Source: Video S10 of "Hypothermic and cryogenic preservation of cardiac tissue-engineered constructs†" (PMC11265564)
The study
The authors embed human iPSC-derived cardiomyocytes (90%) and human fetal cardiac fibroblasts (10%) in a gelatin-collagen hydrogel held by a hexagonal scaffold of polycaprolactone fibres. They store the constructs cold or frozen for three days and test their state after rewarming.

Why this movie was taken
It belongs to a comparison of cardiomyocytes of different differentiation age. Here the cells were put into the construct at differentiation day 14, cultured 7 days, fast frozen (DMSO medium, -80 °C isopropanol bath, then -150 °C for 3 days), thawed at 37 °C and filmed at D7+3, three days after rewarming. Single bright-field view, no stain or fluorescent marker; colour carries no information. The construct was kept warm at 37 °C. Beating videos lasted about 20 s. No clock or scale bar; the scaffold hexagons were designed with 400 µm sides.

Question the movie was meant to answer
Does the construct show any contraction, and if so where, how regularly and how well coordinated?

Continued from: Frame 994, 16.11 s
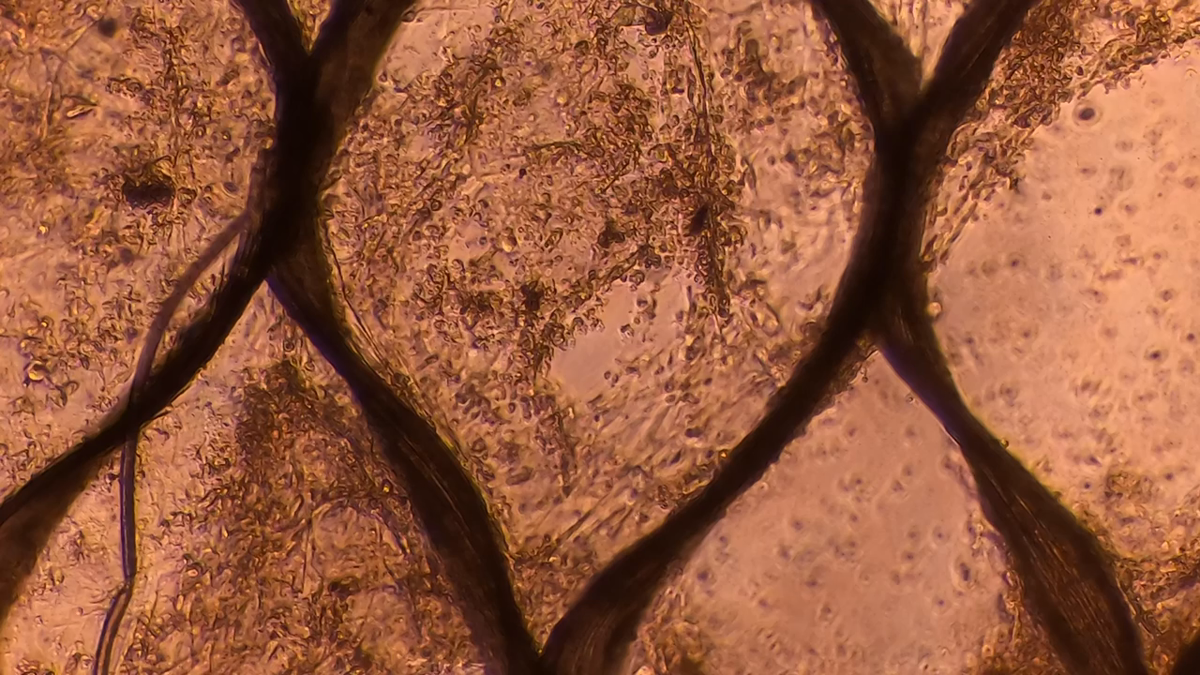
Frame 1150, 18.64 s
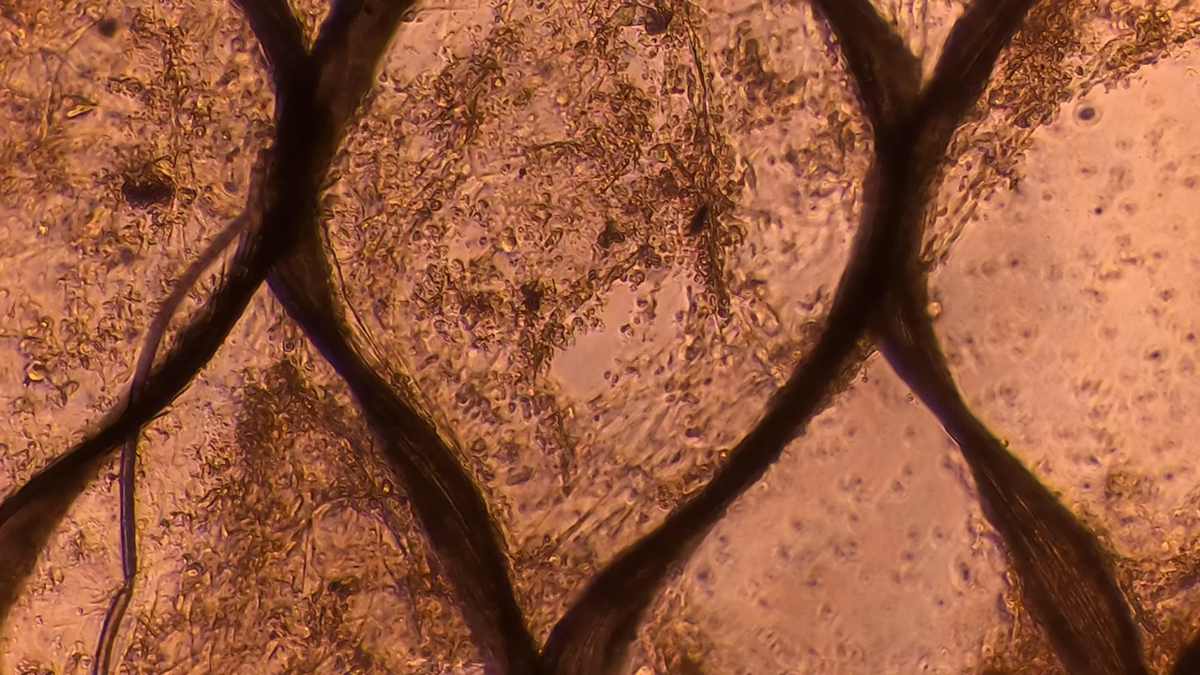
The gap-side myocytes break their longest pause and contract from about 16.6 to 17.5 s, 4.3 s after their previous beat, with the same direction and a similar size as before. The dark clumps and cells along that side of the cell-free gap are drawn together by about half a micrometre and recoil. The left-edge group beats at 17.6 s and the strut-side group at 17.65 s, just as the gap-side patch finishes.

The gap-side beats have kept their strength while their intervals lengthened from 2.8 to 4.3 s. The contractile machinery of these cells is therefore probably steady, and what changes is the pacemaking that triggers it; a slower diastolic depolarisation or slower calcium clock could do this. The three islands beat at roughly 17, 25 and 30 per minute on average with no fixed order. The movie thus shows surviving excitability without coordination, and movements far too small to squeeze the construct as a whole.

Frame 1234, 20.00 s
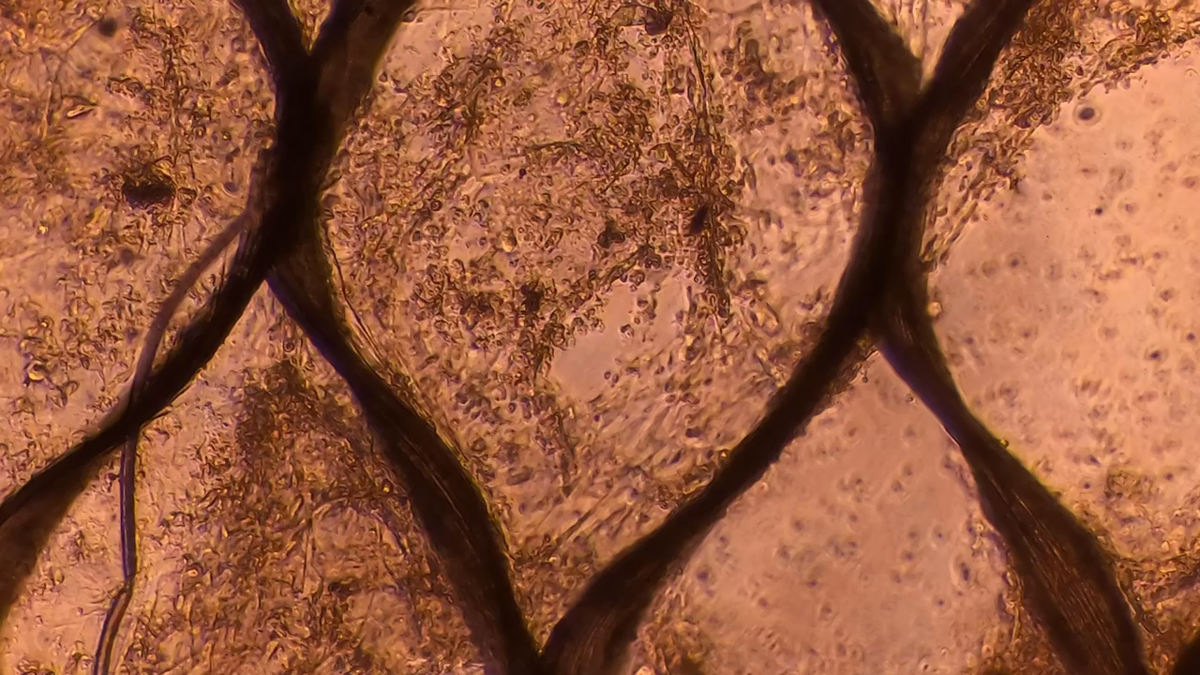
The gap-side myocytes start one more contraction at about 19.5 s and are still shortened when the movie ends at 20.00 s. This pause, about 3 s, is shorter than the last, so their slowing was not a steady run-down. The strut-side group finishes relaxing by about 18.9 s, and the left-edge group rests. Around them, most of the dense central network, the right-hand flap and the left compartments show no beat of their own.

The tissue has therefore kept its architecture and a few excitable islands, but not joint pumping. Each island can still fire, shorten and relax, so its myocytes are alive; the silent majority may be dead, electrically silent, too weak or poor in myocytes. If this is the frozen day-14 construct, freezing and thawing did not abolish contraction completely. Twenty seconds of one field cannot show how much was lost, or whether differentiation age mattered.

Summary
In working engineered heart muscle, iPSC-cardiomyocytes pace themselves, release calcium, shorten their sarcomeres and pull on gel and neighbours, while gap junctions spread the excitation. Here the cells form crowded networks in the central and left compartments, with elongated cells along some struts and mostly rounded, scattered cells in the right-hand gel.

From 0.10 to about 0.4 s the whole construct shakes by up to roughly 3 µm and settles. Cells, gel and struts move together, so this is a knock and no beat. After that, three small islands of myocytes contract repeatedly, each by only about half a micrometre: one beside the cell-free gap in the central compartment, one clinging to the strut between the central and left compartments, and one at the outer edge of the upper left compartment. The rest of the field shows no clear beat.

Some heart muscle is therefore alive and excitable, but weak, patchy and not electrically joined. If this is the frozen day-14 construct, contraction survived freezing in a few places. Bright field cannot say whether the silent tissue is dead, silent or poor in myocytes.

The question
The construct does contract, at three sites and too weakly to see easily by eye. The strut-side island is the most regular, with beats at about 0.97, 3.5, 5.9, 8.5, 10.7, 12.9, 15.3 and 17.7 s (about 25 per minute), a rise of roughly 0.2 s and a slow return of over 1 s. The gap-side island starts beats near 2.3, 5.2, 8.5, 12.3, 16.6 and 19.5 s, with intervals from 2.8 to 4.3 s (about 17 per minute). A slight offset in its cells at 0.00 s suggests it was probably just finishing another. The left-edge island starts beats near 1.4, 3.3, 5.2, 7.0, 9.3, 11.2, 14.0, 15.9 and 17.6 s (about 30 per minute, irregular).

The three keep no fixed order, so there is no field-wide coordination. A twitch of similar size in other dense tissue would have been detected, but fainter beats, or beats masked in the sparse gel by material floating past, could be missed. The movie alone cannot show that freezing caused the weakness. In the film that is probably the unpreserved day-14 control at the same time, only one small area at the edge of the field beats clearly, about once a second, whereas the probable pre-preservation day-14 film beats across the whole field. Those identities rest on file order and each film shows a single field.

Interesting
1. The gap-side and strut-side islands lie in one continuous-looking network but ignore each other (for example at 10.65 and 15.3 s, when only the strut-side island fires). Lost gap junctions, dead cells or fibroblasts between them could block excitation. The independence is clear, its cause is a guess. Connexin-43 and viability staining with calcium imaging across the border would test it.

2. The gap-side intervals lengthen from 2.8 to 4.3 s (2.3 to 16.6 s) and then shorten, while beat size stays similar. This suggests unsteady pacemaking in cells whose contractile machinery is stable, with moderate confidence because there are only six beats. Electrical pacing at a fixed rate would show whether force and timing are then normal.

3. The strut-side island rises quickly and relaxes over more than 1 s, longer than the gap-side island's beat of about 0.6 s at half height. Slow calcium reuptake or a stiffer load from the strut could explain this. The difference in shape is clear, its cause is not. Recording calcium and displacement together would separate slow calcium removal from mechanical drag.

